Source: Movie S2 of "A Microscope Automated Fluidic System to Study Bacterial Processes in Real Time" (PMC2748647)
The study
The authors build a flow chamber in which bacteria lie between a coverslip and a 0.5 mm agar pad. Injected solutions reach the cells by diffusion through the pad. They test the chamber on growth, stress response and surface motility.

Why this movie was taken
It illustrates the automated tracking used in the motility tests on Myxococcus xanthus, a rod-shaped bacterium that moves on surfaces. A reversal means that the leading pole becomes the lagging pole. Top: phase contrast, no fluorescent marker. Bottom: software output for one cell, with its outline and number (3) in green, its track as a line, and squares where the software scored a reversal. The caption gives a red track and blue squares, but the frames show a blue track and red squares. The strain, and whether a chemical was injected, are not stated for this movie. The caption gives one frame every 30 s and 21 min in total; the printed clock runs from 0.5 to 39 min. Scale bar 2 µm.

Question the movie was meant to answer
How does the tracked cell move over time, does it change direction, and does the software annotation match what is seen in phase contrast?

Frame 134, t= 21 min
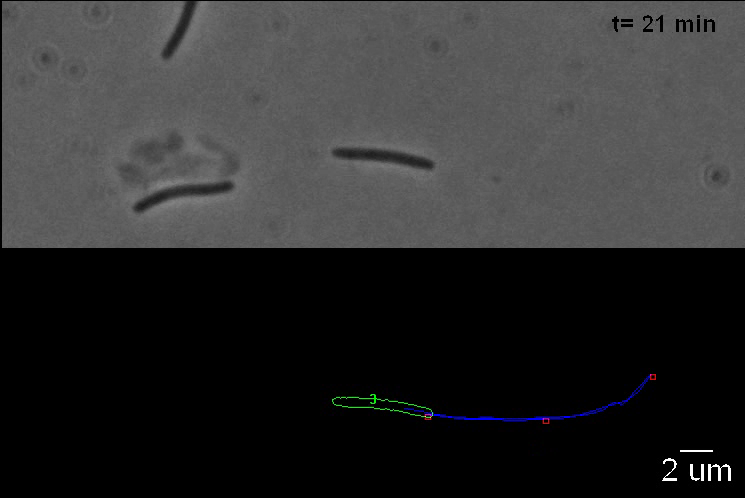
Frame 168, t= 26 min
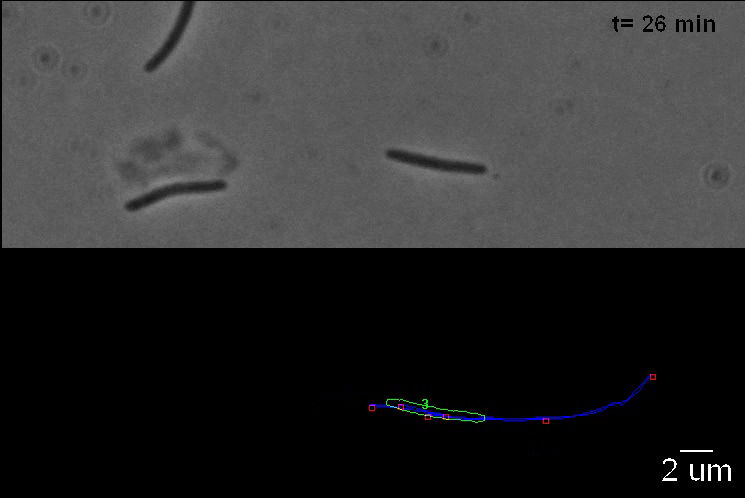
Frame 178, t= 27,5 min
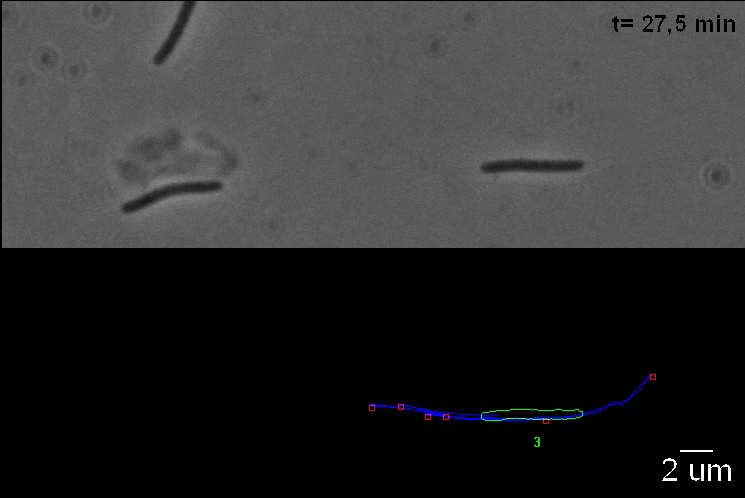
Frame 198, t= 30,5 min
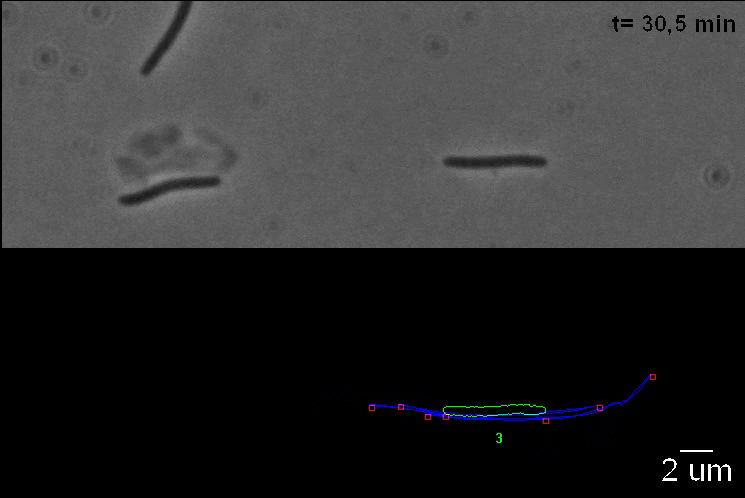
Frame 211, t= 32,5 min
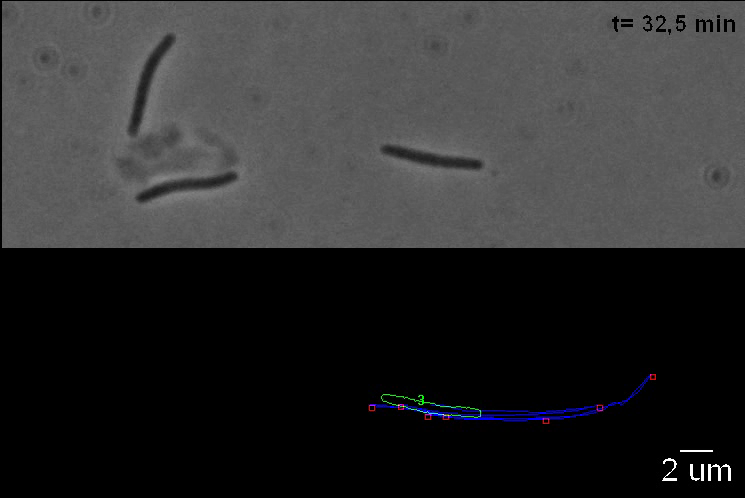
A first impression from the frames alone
The substrate drifts sideways under the fixed tracking grid, so the later 'off-trail, fresh ground' readings are probably wrong. The speck near cell 3's path and the clump shift together by very roughly 0.7-0.9 µm in one direction and about 0.4 µm in the other over the movie, mostly in its second half, while the ring-shaped marks stay still and so probably sit in the optics. Cell 3's later passes lie to the same side of the earlier ones by a similar amount (about 0.4 µm by 31-32.5 min), and the small kink in the track near 33 min coincides with a speck jump. The track and squares appear to be drawn without drift correction. If so, cell 3 was still retracing its own path closely at 30-33 min. That strengthens slime-trail guidance and weakens the earlier notes' claim that it left the trail at about 33.5 min. The middle cell's 0.2-0.3 µm 'rocking' may also be partly jitter. Distances are estimated by eye from the contact sheets.

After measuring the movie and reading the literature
Picture drift hid a bacterium's close retracing
In this one movie the specimen slid by nearly 1 µm under the camera, and once that slide is removed the single tracked bacterium's eight runs, which looked up to half a micrometre apart, mostly fall within about 0.1 µm of one another.

Myxococcus cells gliding on agar often follow trails, so it matters whether a reversing cell runs back along its own line or takes new ground. Here the software's drawn track shows later passes displaced to one side by about half a micrometre. The first reader suspected that the ground had moved, not the cell. For this movie, measurement agrees.

The file holds 78 real images. A debris clump shifts about 0.75 µm up and 0.56 µm left, with abrupt jumps, while four ring marks stay within 0.34 px SD. A separate speck follows the clump (r = 0.99 and 0.98), and so does faint texture across the cell-free field. The drawn track follows uncorrected positions to about half a pixel.

Removing the drift collapses the eight runs of the one tracked cell. The greatest separation between pass means falls from 0.54 to 0.03 µm with the clump, or 0.11 µm with the coarser texture. The speck alone gives 0.034 µm scatter against 0.173 raw. Reversing the correction worsens the overlap, and none of 200 time-shuffled drifts reproduces it.

Retracing is close but not exact. On ground outside the body at reversal, the cell matches its earlier path within 0.03-0.05 µm rms after six of seven reversals; the seventh has too few points. The leading micrometre strays more: 0.076 µm rms, and beyond 0.1 µm in 7 of 34 images. Guidance by something left behind is a fair inference, but neither slime nor groove is visible.

Two details need amending. Cell 3 did leave its own ground, at about 34.0 min. It then lay for three images on ground vacated by the middle cell about 27 min earlier; yet when its tip first approached that footprint, at 21-22 min, it was 0.14-0.47 µm to one side. That single encounter may be chance. The middle cell's sideways motion is mostly drift, but its lengthwise rocking is real.

The cause is untested. Stage drift and repositioning are likely, since ten stored fields were used with a motorised stage and no correction is mentioned; pad slippage remains possible. The paper's reversal scoring is hardly affected for this cell. Fig. 4D carries the same track but stops before the worst drift. Movie S1 could not test repetition.

Trail following and stage drift are both published. This is a correct diagnosis of a technical artefact, useful against a false claim that the cell left its trail during 21-33.5 min, and not new biology.

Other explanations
Pad sliding or swelling with a still stage: predicts the same shared shift and the same corrected track. Against: jumps that reverse within 0.5-1.5 min. Not excluded, about 25%.

Cell 3 laying parallel passes on fresh ground at 21-33.5 min: refuted by clump and speck registration; texture leaves up to 0.11 µm. About 2%.

Clump pushed by cells, giving a false correction: refuted, since an isolated speck and field-wide texture move alike. About 1%.

Debris and cells moving independently: refuted by the same correlations and by the shuffle test. About 1%.

Retracing only because a stiff rod backs along its own body: cannot explain matching outside the body, though the trailing body must follow the tip and so is not independent evidence; the tip figures are the fair test. About 15% as a major contributor.

Groove in the agar rather than slime: not distinguishable here.

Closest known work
PMC4881031 (passages read), the nearest for biology: M. xanthus between gelled medium and a coverslip follows trails and matrix-lined furrows. Same geometry and guidance; differs in describing collective traffic, and predicts that single-cell furrows guide little.
PMC11355451 (passages read), the nearest for the artefact: multi-position time-lapse produces stage drift and jitter that must be aligned. Other cells and instruments.
PMC3721248 (passages read): slime and membrane material behind gliding cells, citing Burchard 1982 on trail following, and using this chamber; the passages read give no retracing precision.
PMC4415783 (abstract opening only): short-range guiding, modelling.
PMC2748647 (source, opened): does not mention the drift.
Left as new: only the diagnosis of drift in this movie and a retracing precision for one cell.

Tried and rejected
Lab-frame texture correlation (-0.46) was discarded because subtracting the time median forces a negative value. Speck detections with z below 4 were excluded as misses under or beside the cell. The outline-centroid offset was discarded because the number label disturbs segmentation. Texture registration leaves a slow residual of about 0.1 µm against the clump, probably (untested) from median subtraction and its template, so it is an independent but coarser check. S1 drift was not accepted: block registration suggested a slow shift but image-to-image registration disagreed. My earlier wording 'more than a body length away' was wrong: the test used ground outside the cell's body at reversal. My earlier claim that the cell holds a single line within 0.03-0.05 µm was narrowed after the tip was measured separately.

